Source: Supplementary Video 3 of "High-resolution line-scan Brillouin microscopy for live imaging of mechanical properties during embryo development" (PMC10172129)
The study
The authors build a line-scanning Brillouin microscope, which reads mechanical properties from light scattered by the sample without contact or label, combine it with light-sheet fluorescence (SPIM), and test it on living fruit fly, ascidian and mouse embryos.

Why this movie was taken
It is a long-term test on an embryo of the ascidian Phallusia mammillata, starting at the late tailbud I stage; no genetic or drug treatment is mentioned. Left: SPIM fluorescence (grey) of the lipophilic dye FM4-64, which marks membranes. Right: Brillouin shift map of the same embryo, colour scale 4.95 GHz (dark) to 5.25 GHz (yellow); the shift is related to elastic properties. Both panels show a single plane (z = 33 µm) from a volume of about 190 × 190 × 111 µm, acquired in about 9 min. The printed clock (hh:mm) runs from 00:00 to 13:46. Scale bar 30 µm.

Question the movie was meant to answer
Do the embryo's structure and its Brillouin shift change over about 14 h, where and when, and do the two channels correspond?

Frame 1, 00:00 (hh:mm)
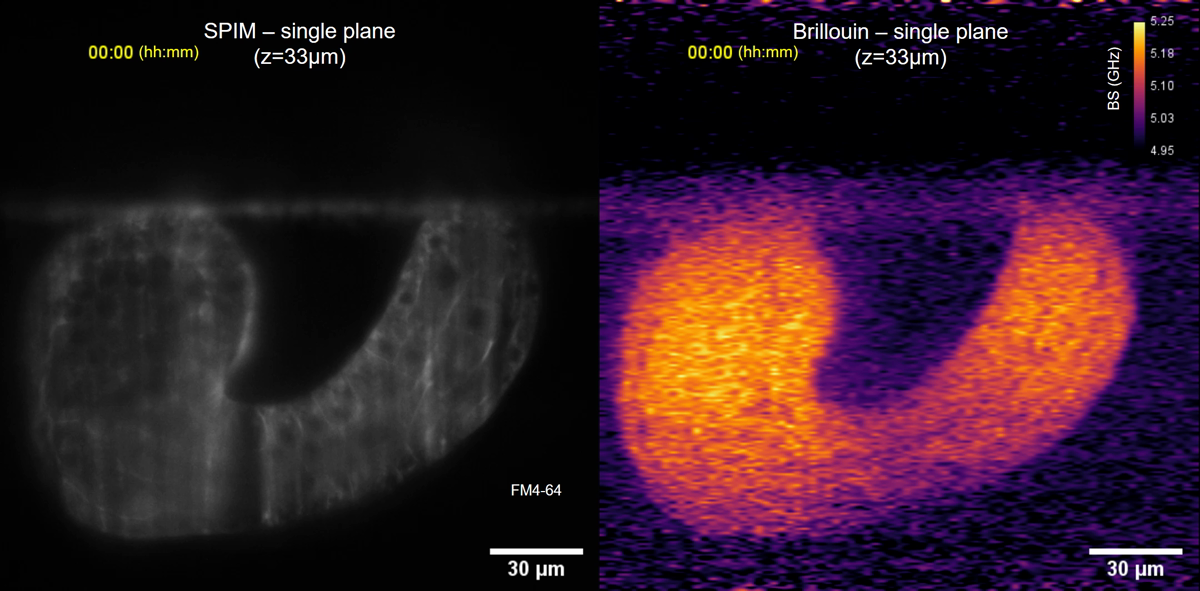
The system is a chordate embryo built from few cells: an ascidian at the late tailbud I stage, already divided into a rounded trunk and a tail folded around toward it. From other work, the tail bends ventrally at tailbud stages (PMC8718802), so the concave, tail-facing side of the trunk is probably ventral and the convex side dorsal. The trunk holds yolk-rich endoderm, mesenchyme and the developing brain, while the tail carries a notochord flanked by muscle, with a nerve cord dorsally and an endodermal strand ventrally. A single-layered epidermis encloses both and secretes the tunic. The experiment asks whether tissue mechanics change as this body plan is remodelled.

Here FM4-64 outlines small surface cells, probably epidermis, and long internal boundaries in the tail that may separate axial tissue from muscle. Brillouin shift differs by region: the trunk core is highest and its rim lower, and the proximal tail is lower than the more distal tail in this plane, although the tail continues out of it and a grazing cut could lower the reading. The high-shift core partly overlaps a trunk region with weak dye signal, so membrane abundance does not explain it. Dense, yolky endoderm is a plausible cause, since refractive index and density also affect the shift, so higher need not mean stiffer. The fall toward the trunk's convex side may be partly optical, as striping and shading cross that tissue.

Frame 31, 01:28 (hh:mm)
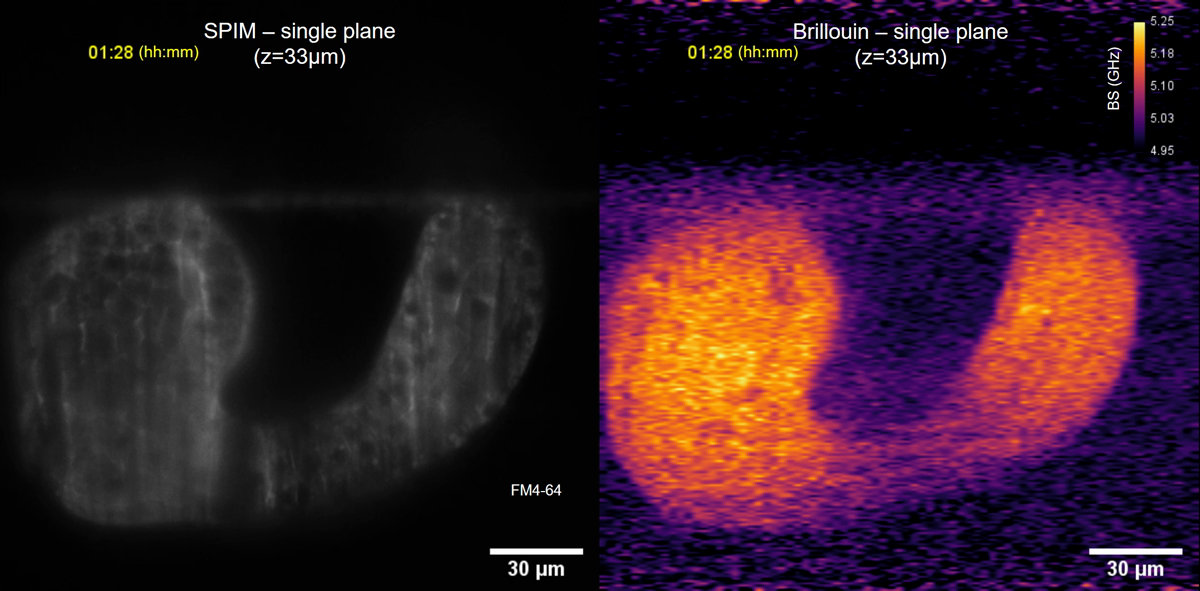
The tail is uncurling from the trunk. The notch between trunk and tail base opens, and at mid-trunk height the gap widens from about 42 to 47 µm; the whole-volume projection shows the same opening, so it is not just this plane drifting. From other work, ascidian tails relax and begin to straighten at late tailbud stages while they elongate (PMC8718802). The trunk looks broader and the tail base slimmer, but one plane cannot show whether tissue thinned or was cut differently, so lengthening is not demonstrated. The tail base also begins to fade in both channels, as if it were starting to leave the plane.

Inside the trunk, a small low-shift pocket appears by 00:59 near the side facing the tail and persists at 01:28, close to a strengthening FM4-64-lined boundary. This may be fluid between an inner tissue and the covering epidermis. Its position on the concave, presumably ventral side argues against the brain's cavity, which is dorsal, although the embryo could be rolled and the pocket could have moved into the plane.

The high-shift trunk core otherwise persists, now extending further toward the convex side.

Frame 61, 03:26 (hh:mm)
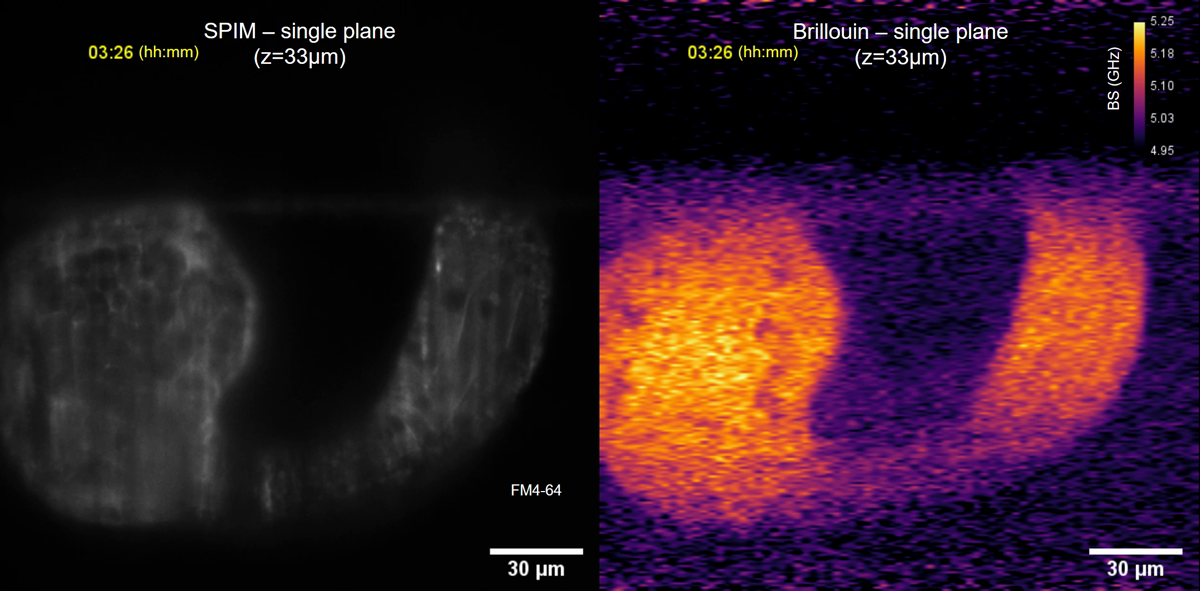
The tail keeps uncurling, a slow, continuous change: the gap at mid-trunk height reaches about 52 µm, and in the projection of the whole volume the notch near the tail base has opened from about 14 to 33 µm since 01:28. Its concave flank straightens, and thin oblique FM4-64 boundaries become clearer distally, perhaps the edges of elongated muscle or notochord cells. The proximal tail fades in both channels, its Brillouin shift approaching that of the surrounding medium while the distal tail stays high. The base keeps a shift well above the medium in the projection, so tissue leaving the plane explains this better than softening.

In the trunk, rounded to polygonal cell outlines become more distinct beneath the epidermis on the tail-facing half. A patch of strong FM4-64 beside the internal boundary brightens by 01:58, then shrinks by 03:26, suggesting folded or tightly packed membranes passing through the plane. The low-shift pocket noted earlier fades by 02:57, but small low-shift spots lie along the same boundary nearer the tail base at 03:26, as if a narrow fluid space were being cut at different places. The core remains the highest-shift tissue, now reaching further toward the convex side, which has moved partly out of view.

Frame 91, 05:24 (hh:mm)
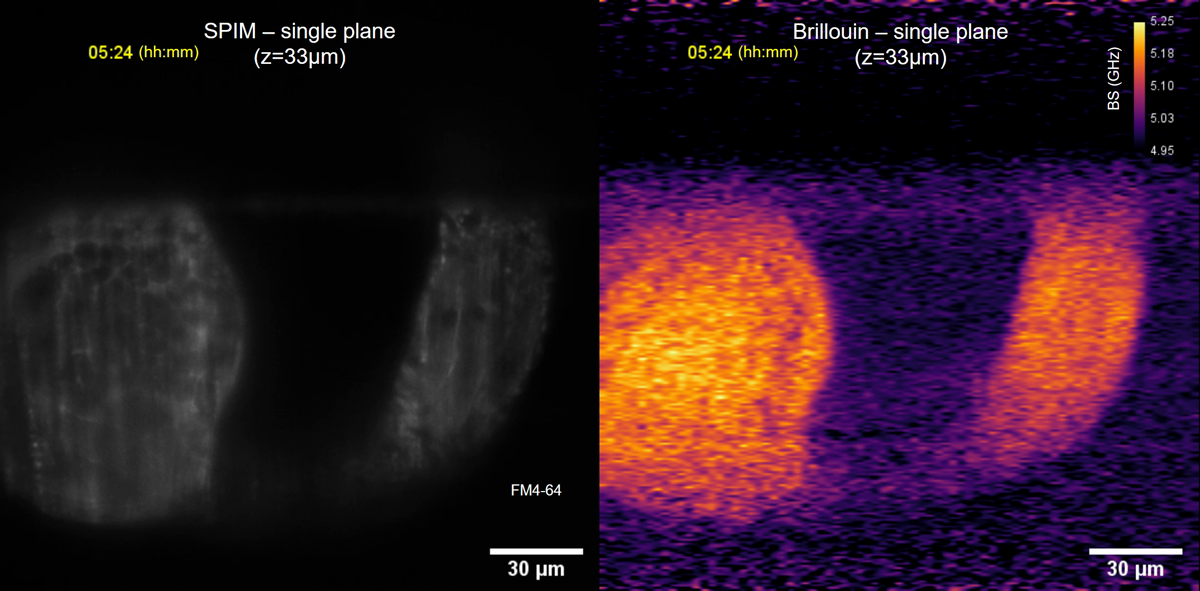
The tail goes on uncurling but is slowing: the gap at mid-trunk height reaches about 55 µm and the notch near the tail base, seen in the whole-volume projection, about 41 µm. The trunk's tail-facing surface becomes more smoothly convex and shifts away from the tail, while the proximal tail almost vanishes from this plane in both channels. Joint loss of dye and shift again points to tissue leaving the plane rather than softening. The distal tail narrows little and keeps its intermediate shift.

In the trunk, a low-shift pocket beside the tail-facing rim is clear at 03:56. By 04:25 it forms a broken cleft alongside the strongly FM4-64-stained internal boundary, then weakens by 05:24. Probably this is a narrow fluid space between the epidermis and deeper tissue. It lies on the concave side, which is ventral in other tailbud ascidians (PMC8718802), so a neural tube cavity is unlikely unless the embryo is rolled. Its weakening could be closure or movement out of plane. The core stays highest in shift, so no trunk-wide mechanical change is evident.

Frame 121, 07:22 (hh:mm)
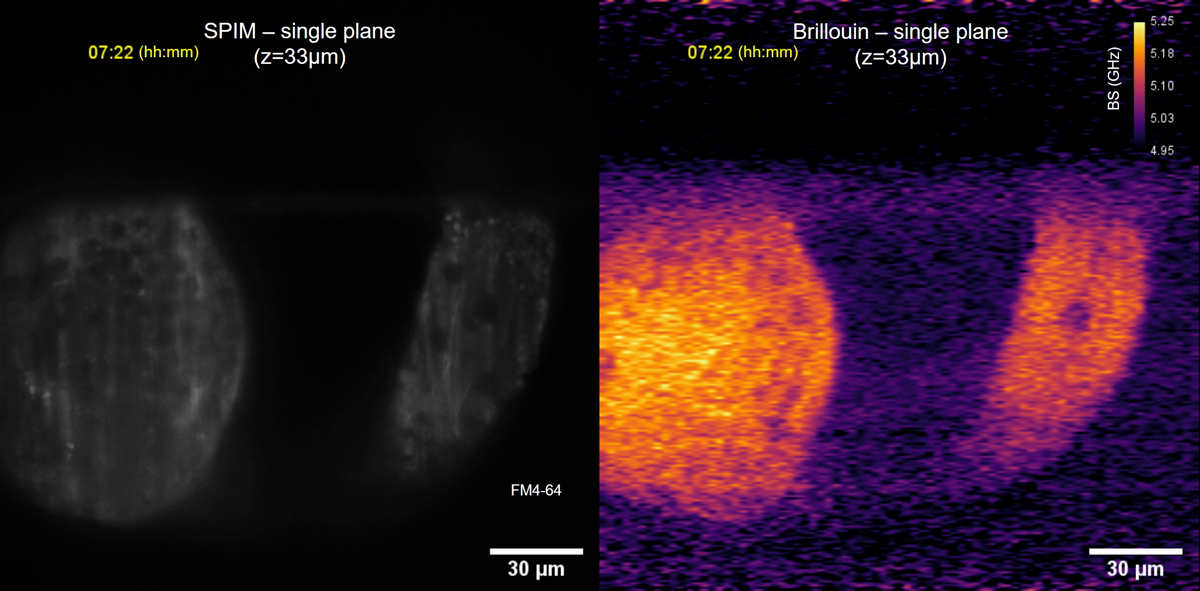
A small fluid-like compartment is probably opening inside the distal tail. A faint low-shift spot around 06:23 becomes a distinct, roughly 8 to 10 µm round pocket by 07:22, with a weakly stained area growing at about the same place in the FM4-64 channel. In other ascidians, notochord cells secrete fluid into separate extracellular pockets between neighbours, which expand and later join into one lumen (PMC10007804). The pocket's rounded form and its position within the tissue fit that process. A nucleus is less likely: weakly stained spots about 5 to 7 µm across, probably nuclei, have been present in the tail from the start without a matching low shift. A vacuole or a pre-existing cavity drifting into this plane remains possible. The surrounding tail keeps its intermediate shift, so the change is local.

The trunk continues to round off, and its remaining link to the tail disappears in this plane in both channels, while the gap between them stops widening, so uncurling has paused. Small low-shift spots remain beneath the tail-facing rim, so the cleft has not permanently closed; the core remains highest.

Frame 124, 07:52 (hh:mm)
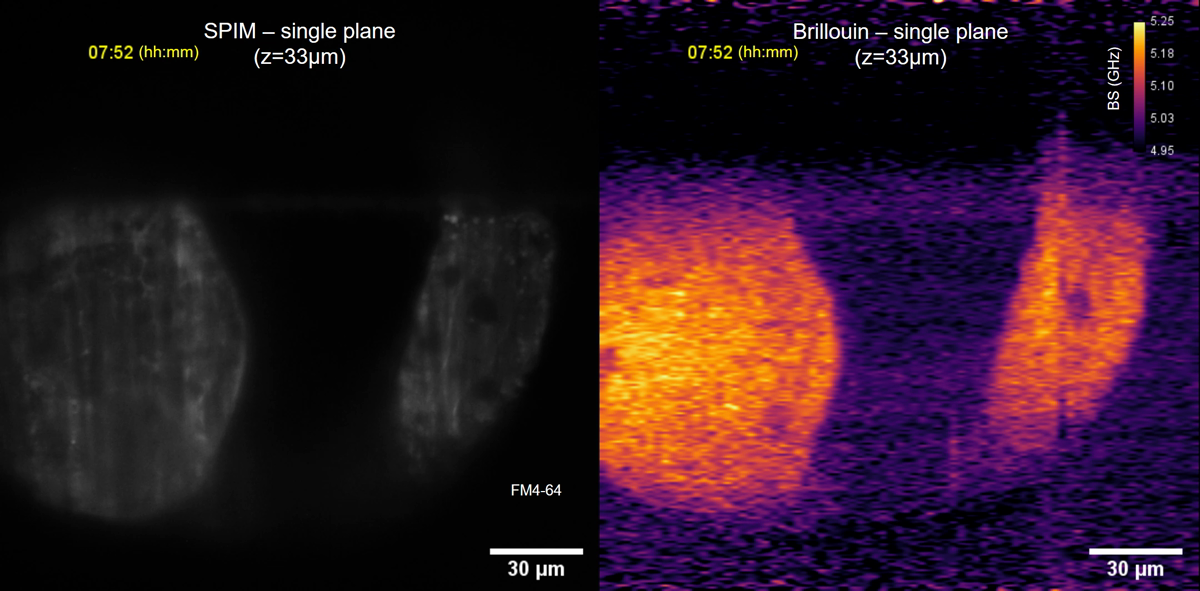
The embryo itself shows no clear change in this half hour; the abrupt split in the tail is an acquisition fault and not a muscle twitch or tissue shear. A strip about 20 µm wide through the distal tail is displaced by several micrometres along straight seams in the Brillouin map, and the edge of the surrounding medium above it is raised by the same disturbance, by about 10 µm. The tail on either side of the strip stays in register, and FM4-64 shows an intact tail. Spontaneous flicks do occur in Ciona at mid to late tailbud stages (PMC9880257), but a flick would not carry the medium's edge with it. The higher shift in the strip continues beyond the tail, so it is not stiffening.

The round low-shift pocket persists, and a matching weakly stained spot, now about 9 µm across, is clearer in FM4-64. That supports a real compartment, though not yet a notochord lumen. The trunk is essentially unchanged, its core still highest and the gap to the tail still wide.

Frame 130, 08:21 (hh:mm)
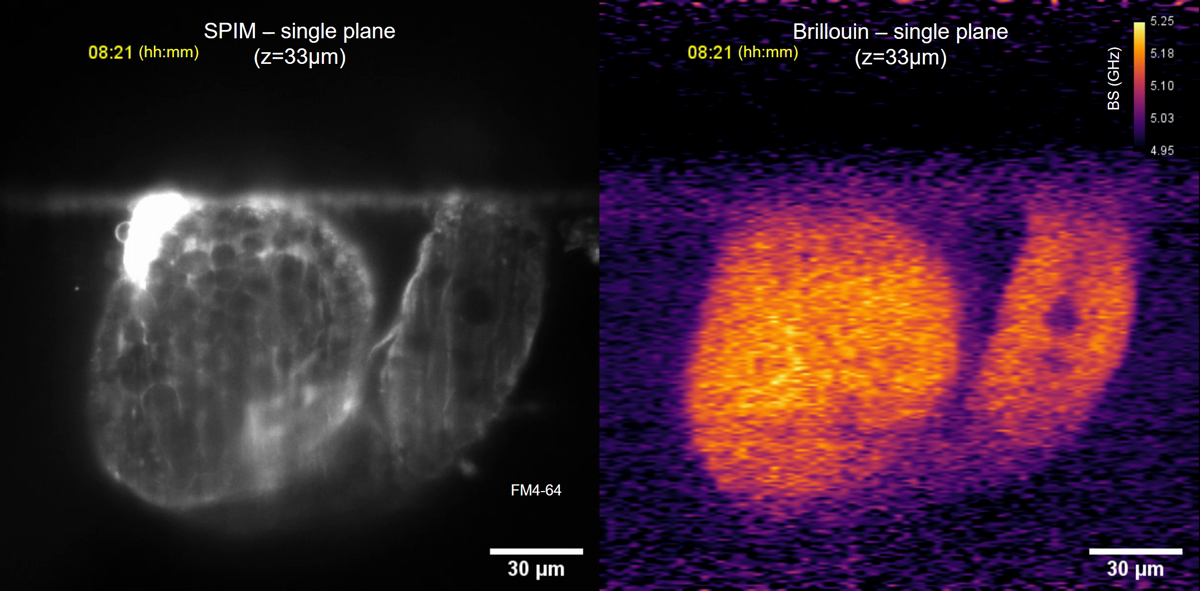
The embryo has abruptly changed posture: the trunk moves about 40 µm toward the tail, closing most of a gap that had been wide at 07:52, while the distal tail and its pocket barely move. The whole-volume projection shows the same jump, so it is a real displacement that undoes the earlier uncurling and not a change of plane. After hours of slow change, a jump within one half-hour interval is not growth. FM4-64, which had been slowly fading, brightens throughout in the same interval, and a saturated band of dye-rich material now lies on the trunk surface and extends beyond the embryo outline. External disturbance, perhaps with fresh dye reaching the embryo, is therefore at least as likely as a tail-muscle contraction; neither is recorded here.

The whole trunk outline is now in view, with rounded cells, perhaps mesenchyme, beneath the epidermis. A band of tail base also returns faintly beneath the trunk in both channels.

Trunk tissue keeps the highest shift, yet its strongly stained area near the tail is comparatively low, so membrane staining and shift do not correspond. The tail pocket persists in both channels, now about 12 µm across, with a smaller low-shift spot beside it, compatible with serial notochord lumens.

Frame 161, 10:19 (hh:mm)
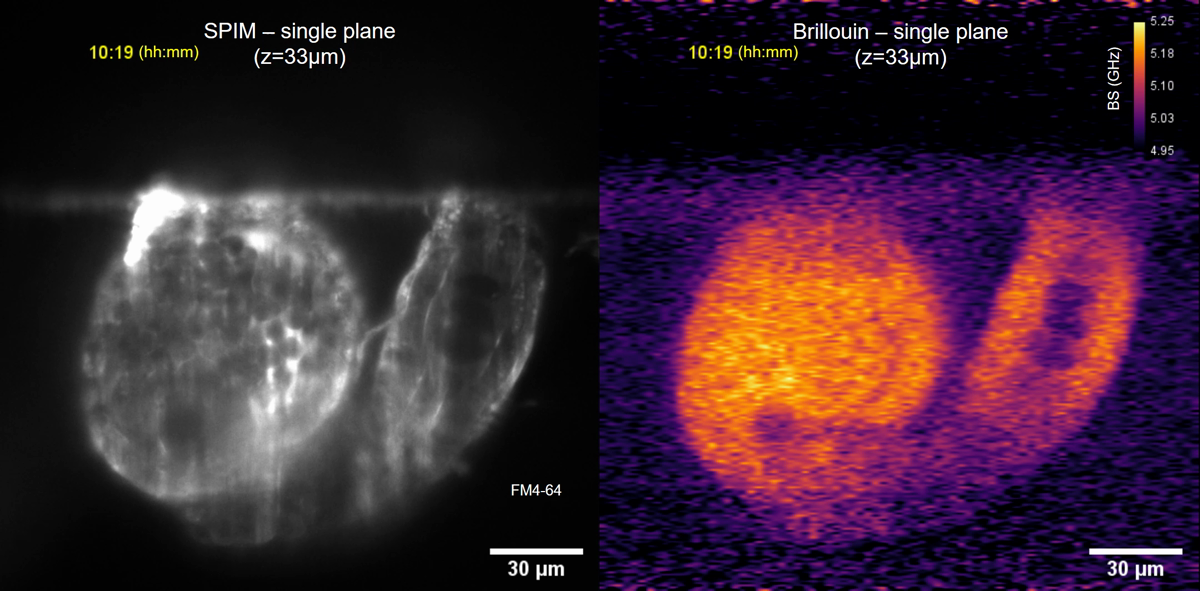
The fluid compartments in the tail are enlarging and beginning to join, which strengthens the reading of a notochord lumen. The two low-shift pockets widen by 08:51, and by 09:50 form one elongated space about 30 µm long along the tail axis. FM4-64 shows why fusion is incomplete: two or more rounded unstained compartments are stacked along the axis with thin stained partitions between them, matching a faint higher-shift bridge at 10:19. This is the arrangement expected if notochord cells secrete fluid between neighbours. The flanking tissue keeps its intermediate shift, so I see no stiffening of the tail wall.

The trunk core stays highest, but a round, low-shift, weakly stained pocket emerges near its base from about 09:20, about 11 µm across by 10:19. It lies toward the convex, presumably dorsal side, so a brain cavity is possible, as is a large vacuole. Near the opposite, tail-facing rim, a low-shift slit appears at 09:50 and bright FM4-64 outlines sharpen around a cluster of cells, perhaps mesenchyme with dye collecting between them. The tail base shows more clearly beneath the trunk, and the gap above it begins to reopen.

At 09:20 half of the Brillouin map, including the edge of the medium, is displaced about 33 µm while FM4-64 shows the tail in place. This is another acquisition fault, not a twitch.

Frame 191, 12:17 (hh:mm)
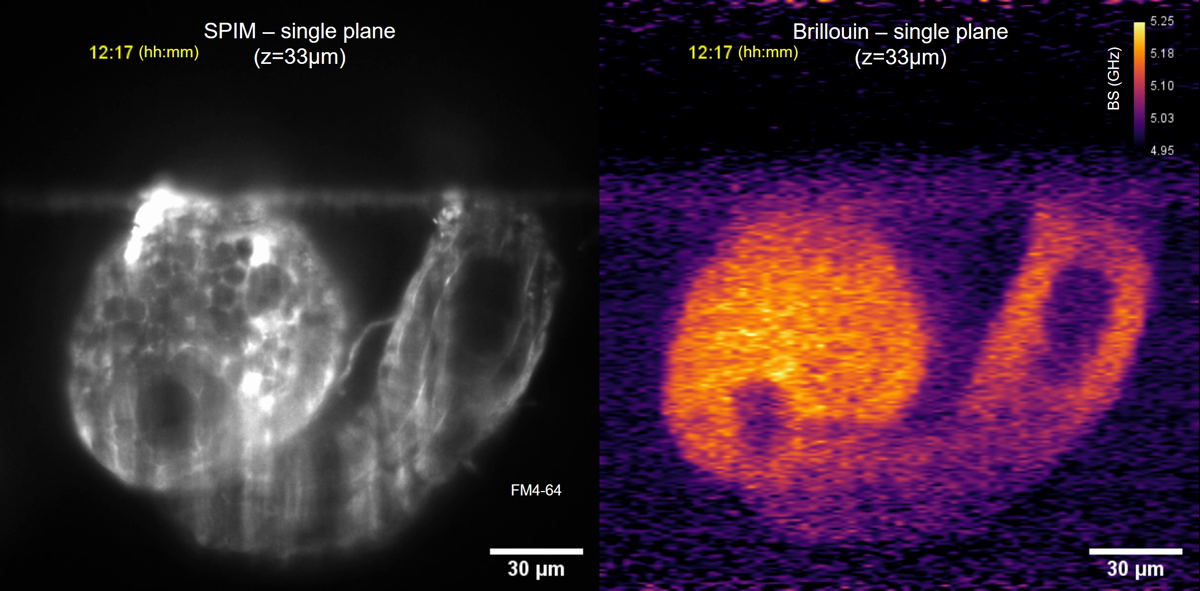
The tail's fluid compartments inflate and become nearly one cavity. Their low-shift area in this plane about doubles between 10:19 and 12:17, to a smooth oval roughly 42 µm long and 19 µm wide filling the tail core. Fusion is gradual: a smaller proximal lobe, about 8 µm across, stays behind a higher-shift bridge until 11:48, and at 12:17 FM4-64 still shows a thin curved partition that the Brillouin map no longer resolves. The convex wall bulges outward by about 4 µm. Pressurised fluid from notochord cells would probably do this, so a notochord lumen remains the best reading, although one plane cannot show whether the tail lengthens.

The cavity near the trunk base also grows, to roughly 24 by 14 µm, so it is unlikely to be a transient crossing of the plane. Its place on the convex, presumably dorsal side suits a brain vesicle, but its identity is open. Its low shift fits watery content.

Meanwhile the tail swings away from the trunk again, the gap widening from about 17 to 27 µm, and the tail base is once more continuous with the trunk in both channels.

Rounded, membrane-lined cells or vacuoles multiply in the upper trunk from 11:18. They could be mesenchyme loosening or, less happily, dye-loaded cells rounding up under stress. The trunk core keeps the highest shift there, so this change in cell outline has no clear mechanical counterpart.

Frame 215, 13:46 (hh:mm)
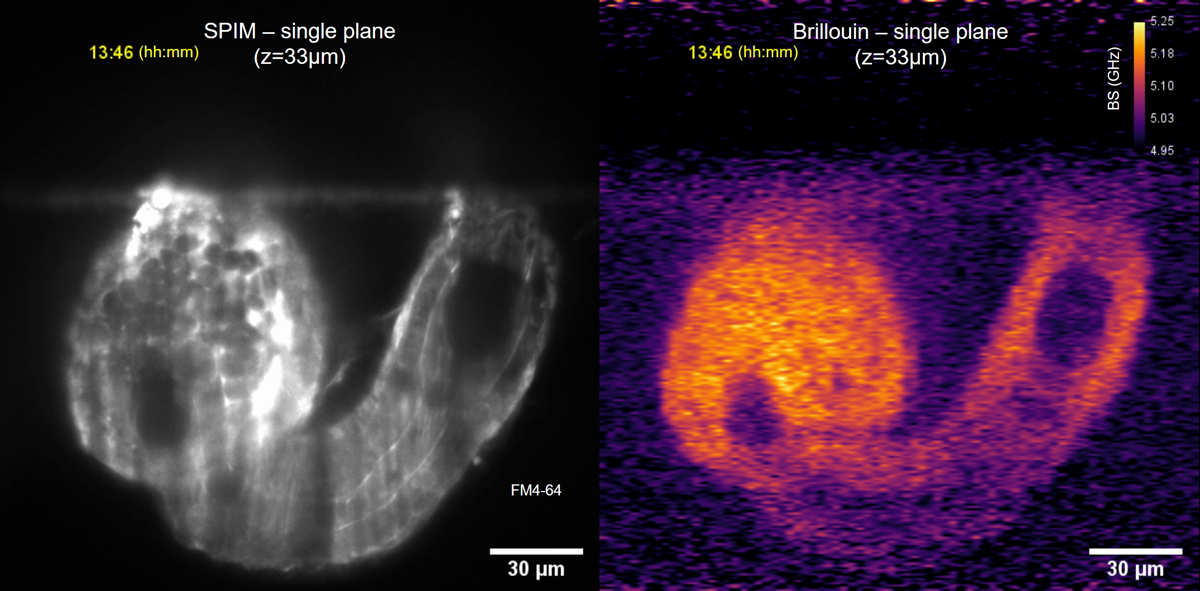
The tail's fluid cavity goes on inflating, now mainly in width: its low-shift area in this plane grows by roughly a fifth from 12:17 while its length stays about the same. The curved FM4-64 partition, still sharp at 12:47, is gone by 13:16, so the last two stacked compartments have probably merged. Beyond the proximal end a fainter low-shift patch emerges by 13:46, separated by a higher-shift bridge, perhaps the next notochord lumen in the series. The flanking wall has slipped by about 0.02 GHz since the cavity was small, a minor change that may only reflect a thinner wall blurred with fluid.

The tail keeps swinging away from the trunk, the gap widening from about 27 to 37 µm, and the whole-volume projection shows it too, so uncurling has resumed after the earlier jump. More of the tail base lies in the plane, with long FM4-64 boundaries curving along it, probably muscle or notochord edges. This supports the earlier view that its disappearance was movement, not softening.

In the trunk, the basal cavity grows further and its walls sharpen. Rounded cells remain numerous, and intense FM4-64 gathers into angular patches between them, suggesting dye-rich material in intercellular spaces or degenerating cells. The core still has the highest shift, so over 14 h the clearest local change is the opening of low-shift cavities.

